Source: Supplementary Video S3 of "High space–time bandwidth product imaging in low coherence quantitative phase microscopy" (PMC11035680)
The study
The authors build a label-free interference microscope (Linnik type, reflection) lit by filtered white light (632 nm, 10 nm bandwidth). They test ways of computing phase maps from the interference images, on etched test objects and on fixed and live cells. One way, the Hilbert spiral transform, needs only a single camera image per phase map.

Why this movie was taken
It is the high-speed test on a live sample. Live human red blood cells, with no stain and no treatment mentioned, were imaged for 6 s at 50 frames per second, with a 20×/0.45NA objective according to the matching figure. It is a single panel. Colour shows reconstructed phase, from dark blue (-2) to dark red (6); the unit is not printed, probably radians. Axes appear to be in pixels; there is no scale bar. The printed clock runs from 0.0 to 6.0 sec. The file has 180 frames, so it may not include every recorded frame.

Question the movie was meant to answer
What can be seen of live red blood cells, and of any changes in them over a few seconds, in phase maps each made from one image?

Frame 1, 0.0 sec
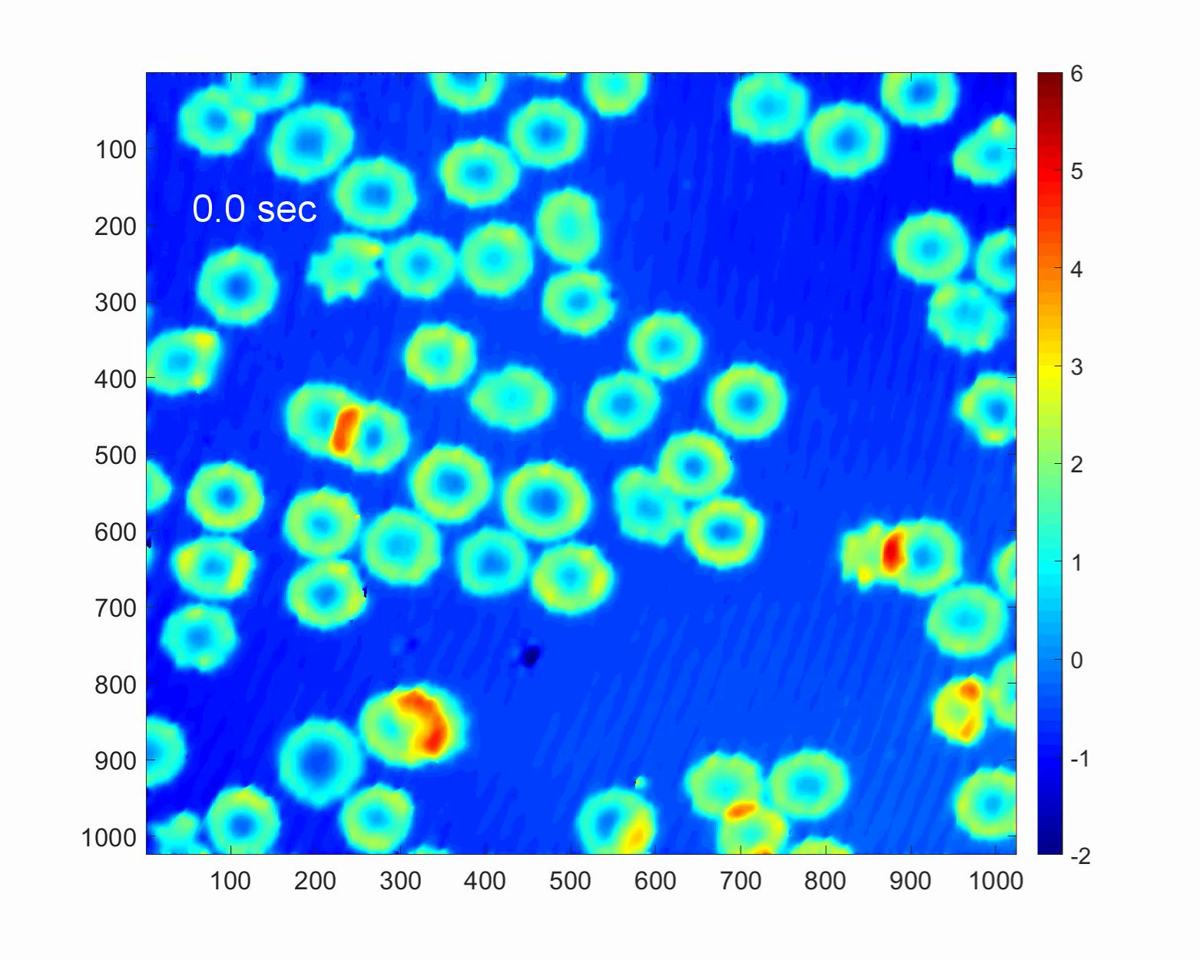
These are human red blood cells, which have no nucleus or organelles: each is a bag of concentrated haemoglobin inside a lipid bilayer, braced by a spectrin–actin skeleton. Haemoglobin raises the refractive index above the medium, so phase reports thickness multiplied by that index difference, roughly haemoglobin per unit area. The biconcave shape gives excess membrane for its volume, which lets the cell fold through capillaries and shortens gas diffusion. In other work, the membrane also flickers by tens of nanometres, driven by heat; whether ATP-dependent remodelling of the skeleton adds to it is still debated [PMC3416845]. Six seconds of fast imaging asks whether such movement, or slower shape change and drift, can be seen.

At the start most cells are intact discocytes lying flat: the rim typically reads about 2, the dimple from about −0.4 to 0.8, and the medium about −0.5. Dimple depth varies, and a few cells are oval with a shallow centre, so they are probably tilted or deformed. Where neighbours overlap, phase reaches 4–5, close to two rims' worth of haemoglobin stacked in the light path. A few cells are spiky, like echinocytes: one stands free in the upper group, and another is the partner in the far-right overlapping pair. ATP loss, a pH shift [PMC11545479] or contact with glass can cause this, but the cause here is unknown. Milder scalloping elsewhere may be early crenation or reconstruction error. A single frame cannot show motion.

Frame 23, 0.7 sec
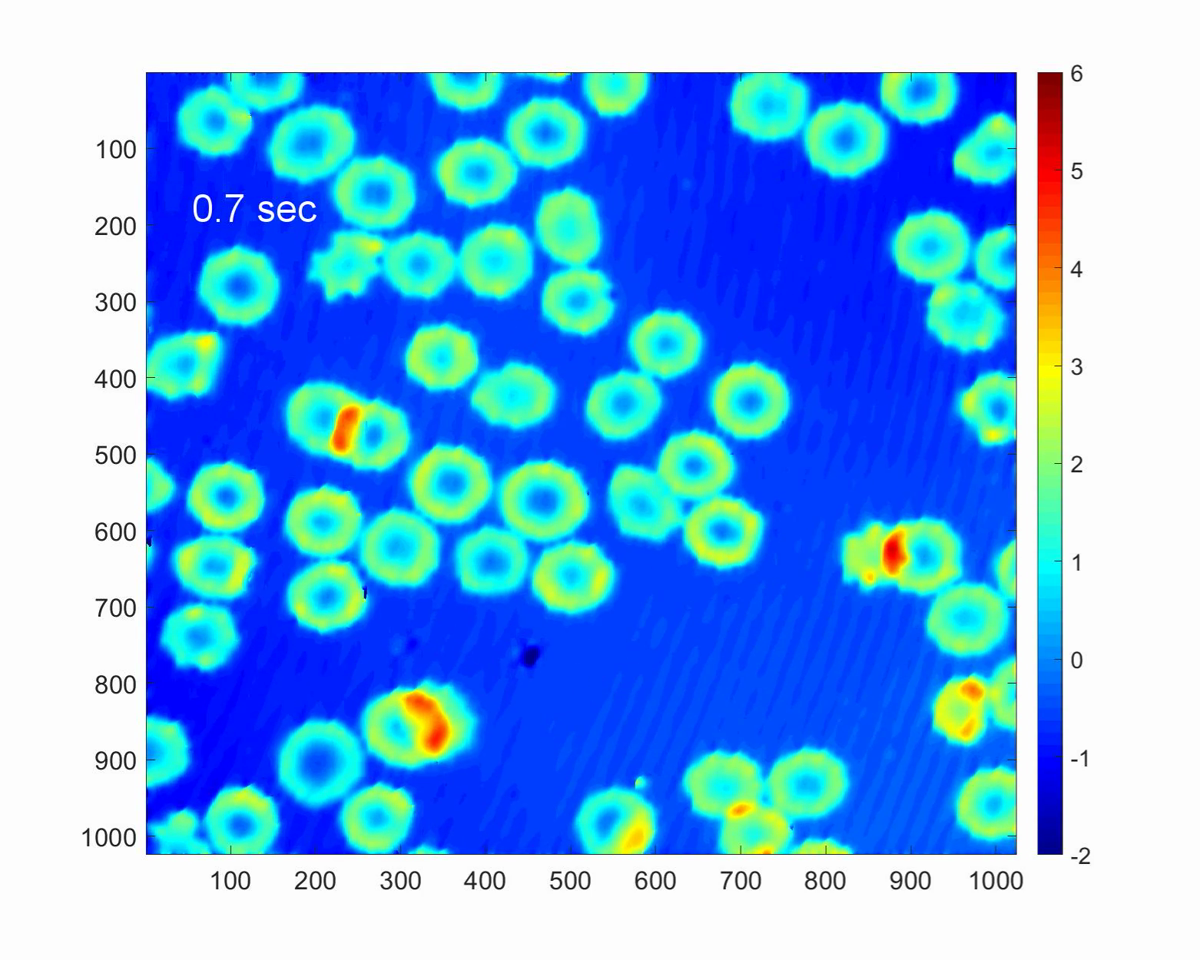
The cells are loosely held rather than firmly stuck, and they begin to shift over the glass in under a second without a clear change in shape class. Several cells in the left and central groups move slightly, while many elsewhere and a fixed dark spot on the background hold position, so this is not a shift of the stage or camera. Two vertical neighbours in the left group move apart by about 7% of a diameter, which suggests individual jostling, probably Brownian motion and weak local flow, rather than one uniform current. Red cells have no motility machinery, so crawling is unlikely.

Overlapping cells change most. In the lowest large pair the right-hand cell slides outward by about a tenth of a diameter and the high-phase overlap shrinks by roughly an eighth, as expected if less haemoglobin is stacked. The smaller overlap between two touching cells at the bottom edge halves, while the far-right pair's overlap grows slightly. Cell–cell contacts therefore look weak and free to slide both ways. In one oval cell the dimple widens and becomes a little shallower, perhaps from a small tilt or membrane bending, though reconstruction error is possible. The spiky cell keeps its spikes, so its shape is stable on this timescale. Nanometre-scale flicker cannot be judged here.

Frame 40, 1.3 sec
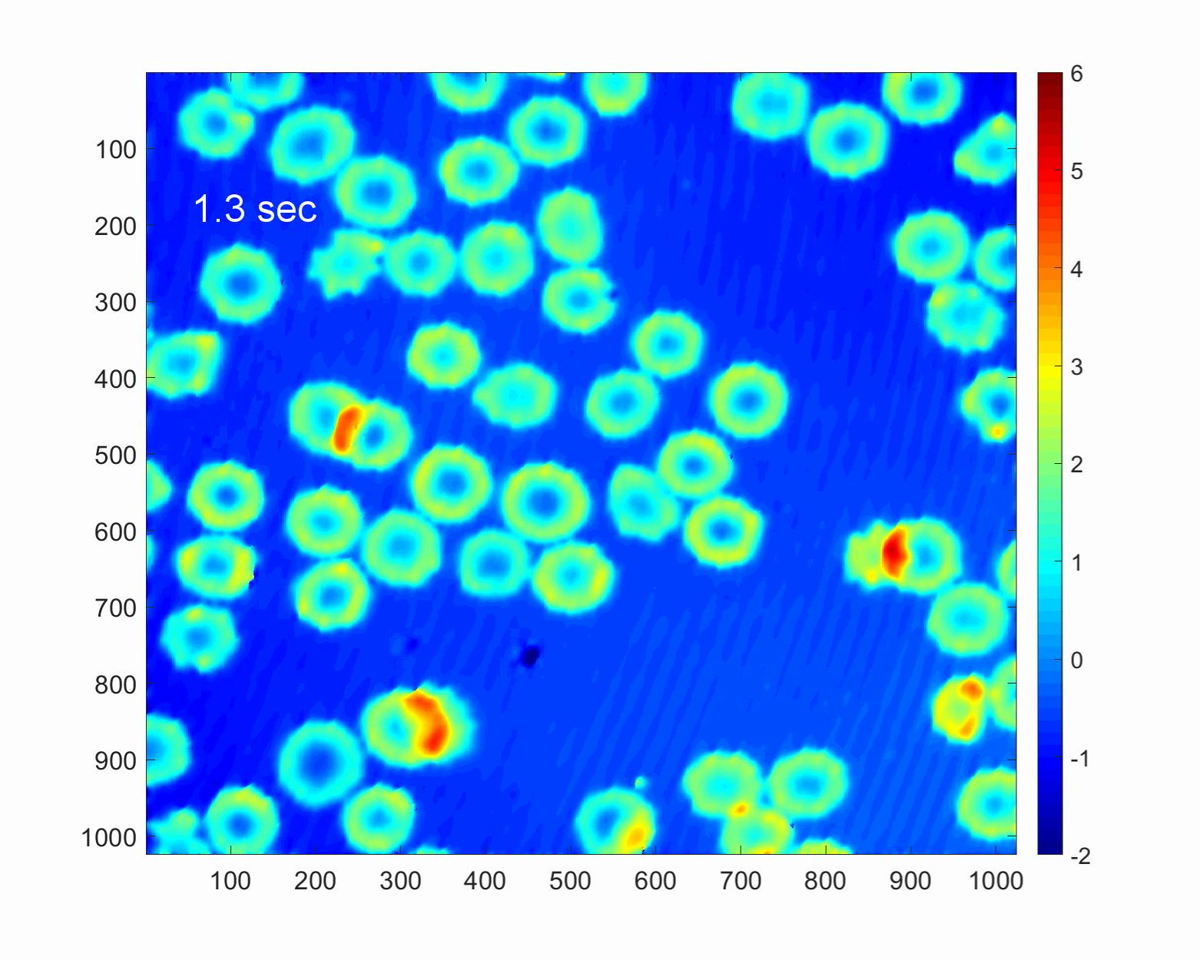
The loose cells keep drifting individually while their shape holds. In the left group, the lower of the two vertical neighbours continues gradually to the right, by somewhat under a tenth of its diameter, while the cell above it and the cell to its left stay nearly put. Taking a normal diameter of 7–8 µm, that is roughly 1 µm/s. Because the movement is one-way, and fast for a red cell diffusing near glass, weak local flow now looks likelier than purely Brownian jostling. Stationary neighbours are probably stuck to the glass.

The cell with two thick opposing flanks shows its right flank a little broader and its dimple slightly narrower. Haemoglobin cannot leave on this timescale, so a small tilt or bend would redistribute it, but phase errors at that edge leave this uncertain.

The lowest large pair shows no further separation, so its sliding is intermittent rather than steady. The touching cells at the bottom edge go on losing their overlap, which falls to about a quarter of its starting area, while the far-right pair's overlap grows a little more. The echinocyte-like cell keeps its spikes.

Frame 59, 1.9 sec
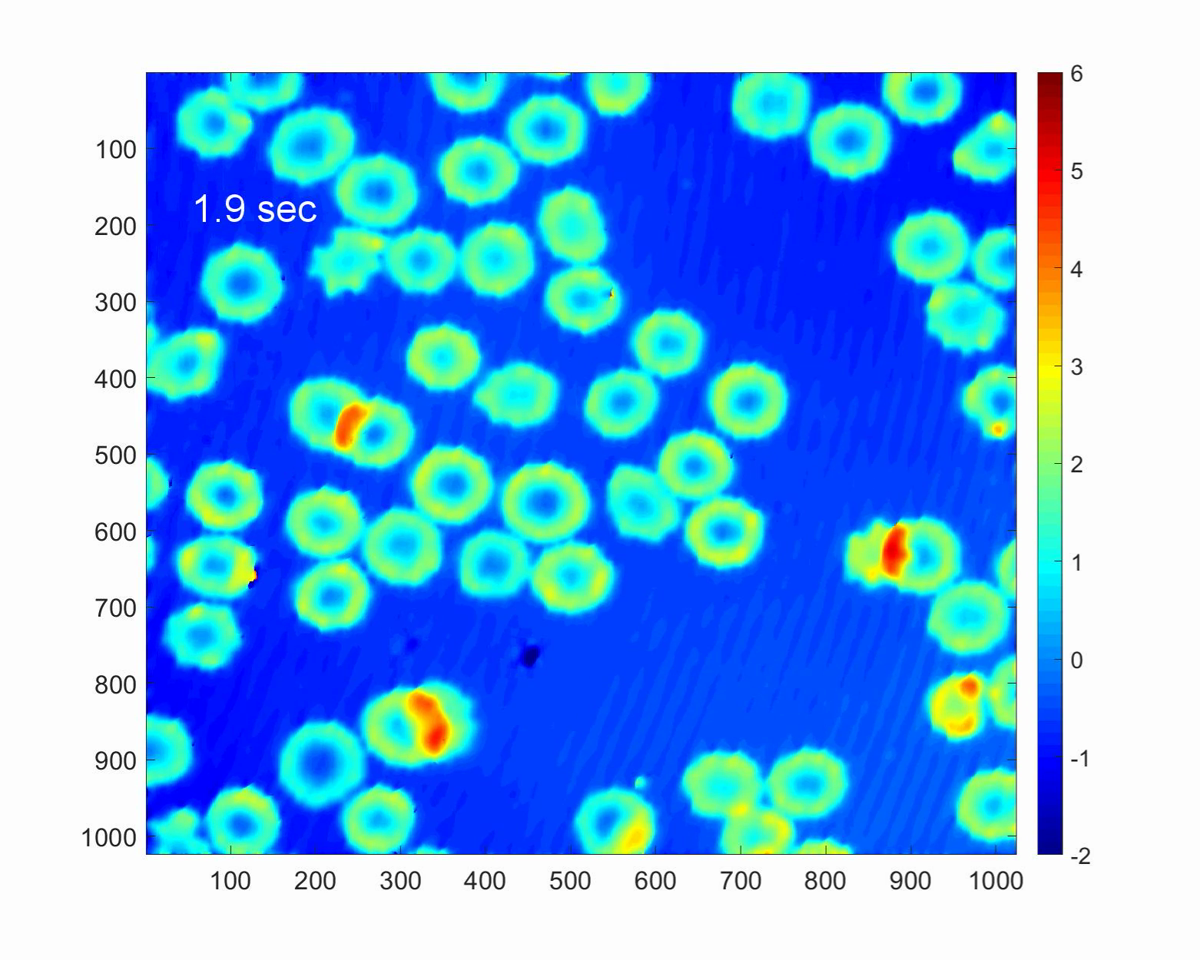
The red cells are still nudged about individually while keeping their shapes, but the evidence for flow has weakened. The lower of the two vertical neighbours, which had been drifting right, has stalled. The scalloped cell at the lower left of its group instead shifts right by about a twentieth of its diameter, turning slightly as its opposite rim bumps move unequally. My last note therefore leaned too far toward steady flow: small, unsynchronised shifts fit Brownian motion of cells loosely tethered to the glass, perhaps with weak local currents.

The cell with two thick flanks keeps its oval outline and dimple. Its right margin suddenly gains a very high phase beside a sharp drop, probably a phase-unwrapping error rather than haemoglobin gathering there, so the flank broadening I noted earlier is also suspect. The echinocyte-like cell keeps its spikes.

The contacts between cells keep changing. The touching pair at the bottom edge loses the last of its high-phase overlap, so the two rims now probably meet edge to edge. The lowest large pair stays stacked with only a slight loss of overlap, and the far-right pair's overlap is now over 40% larger than at the start, its spiky partner having edged further under or over the neighbouring rim.

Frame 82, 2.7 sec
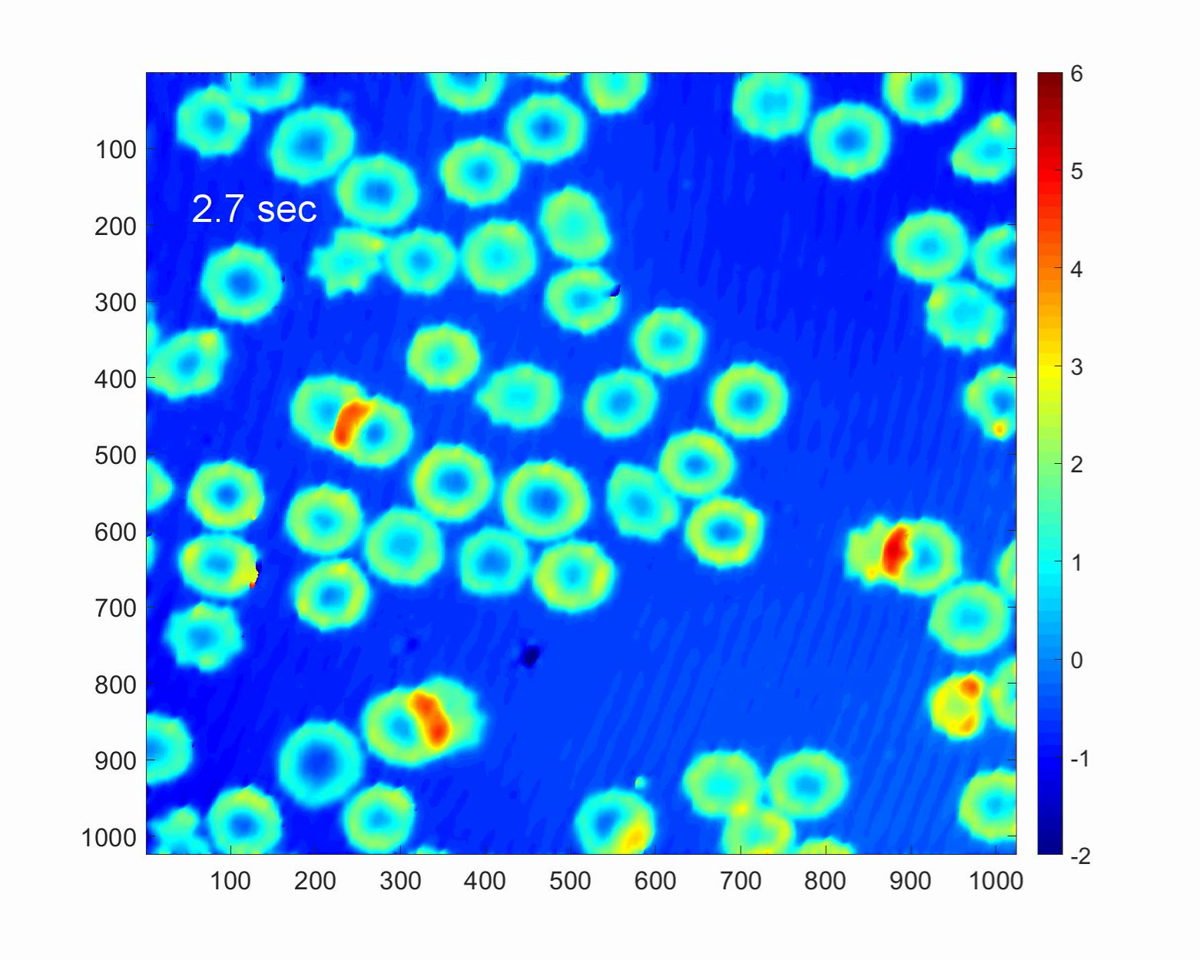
The lowest large pair of red cells slides apart again while the loose single cells rock in place. Its right-hand cell moves outward by about an eighth of a diameter, roughly 1 µm, baring a scalloped outline, and the high-phase overlap shrinks by about a fifth because less haemoglobin is stacked. The left-central and far-right pairs stay stacked.

Rotation is now better supported. In the scalloped cell at the lower end of its column, the upper rim bump moves right while the lower one moves left, a turn of roughly 5–10° about a nearly fixed dimple. Opposite bumps moving together suggest the whole cell is turning, as it could if held by only one or a few contacts with the glass and pushed by Brownian forces or weak flow. Its outline also looks more angular, possibly early crenation, though a small tilt or reconstruction error would look similar.

The oval cell above it shifts right by only a few per cent of its diameter, and the top cell moves slightly the same way, while their neighbours to the right stay put. This shared direction keeps weak local flow plausible. The very high and very low phase at the oval cell's margin keeps rearranging, which supports an unwrapping error. The echinocyte-like cell keeps its spikes.

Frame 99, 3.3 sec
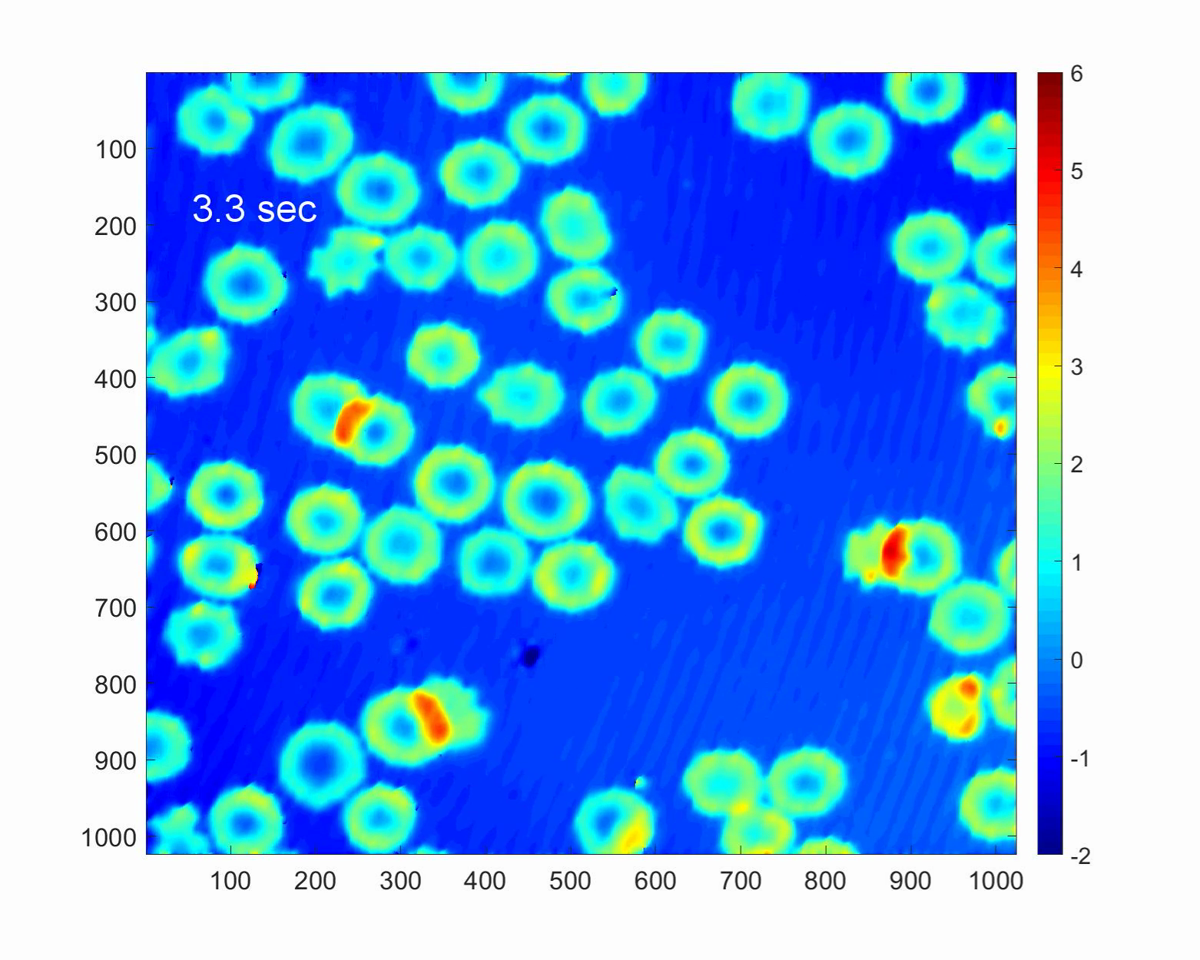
The red cells are still jostling gently, and their individual movements look uncoordinated. The neighbour to the right of the scalloped cell, which had stalled, shifts right again by about 4% of its diameter, or roughly 0.3 µm, with its dimple and rim moving together. The top cell of the left column slips slightly back to the left, and the scalloped cell shifts slightly up and left. Such opposing steps fit Brownian motion of cells held loosely by contacts with the glass. Across the field, however, about seven in ten cells step upward in the frame by small amounts, so a weak shared drift beneath the jostling remains possible.

The scalloped cell does not continue its turn: both rim bumps move the same way, so any rotation is now about a degree. That suggests rocking about its contacts, not steady spinning. Its angular outline persists without clear progression, so nothing here shows advancing crenation.

In the lowest pair the right-hand cell creeps out a little further and the overlap loses about another tenth, so this separation is continuing slowly. The other overlapping pairs stay stacked, and the echinocyte-like cell keeps its spikes.

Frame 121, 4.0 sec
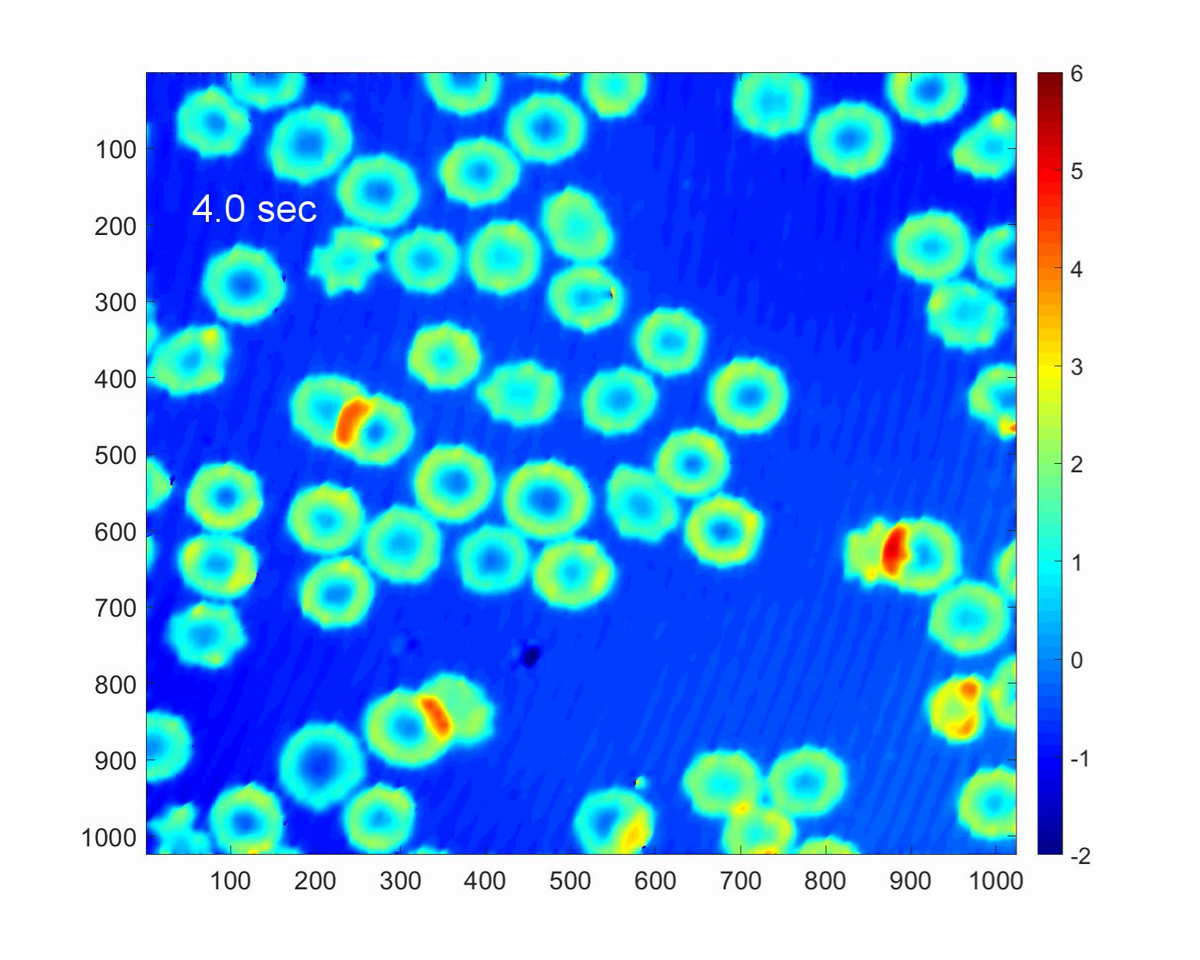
The lowest pair of red cells makes its largest separation so far, while the loosely held single cells keep rocking on the glass. The high-phase band loses over a third of its area as the right-hand cell edges outward by nearly a tenth of a diameter. The two cells are probably sliding apart, so less haemoglobin is stacked; a tilt could contribute. The left-central pair is unchanged.

The scalloped cell has turned back. Its lower rim bump swings right while the upper one barely moves, a turn of roughly 10° opposite to the one before 2.7 sec. Reversal fits a cell tethered at a few contacts and pushed by Brownian forces better than steady spinning. A corner on its right rim is sharper, perhaps from tilt or bending; early crenation remains possible. The neighbour to its right moves right again, by about 2–3% of its diameter, so weak local flow cannot be excluded.

The oval cell's marginal phase error nearly vanishes in the last frame of the interval, leaving both thick flanks and the dimple intact, which confirms that haemoglobin was not accumulating there.

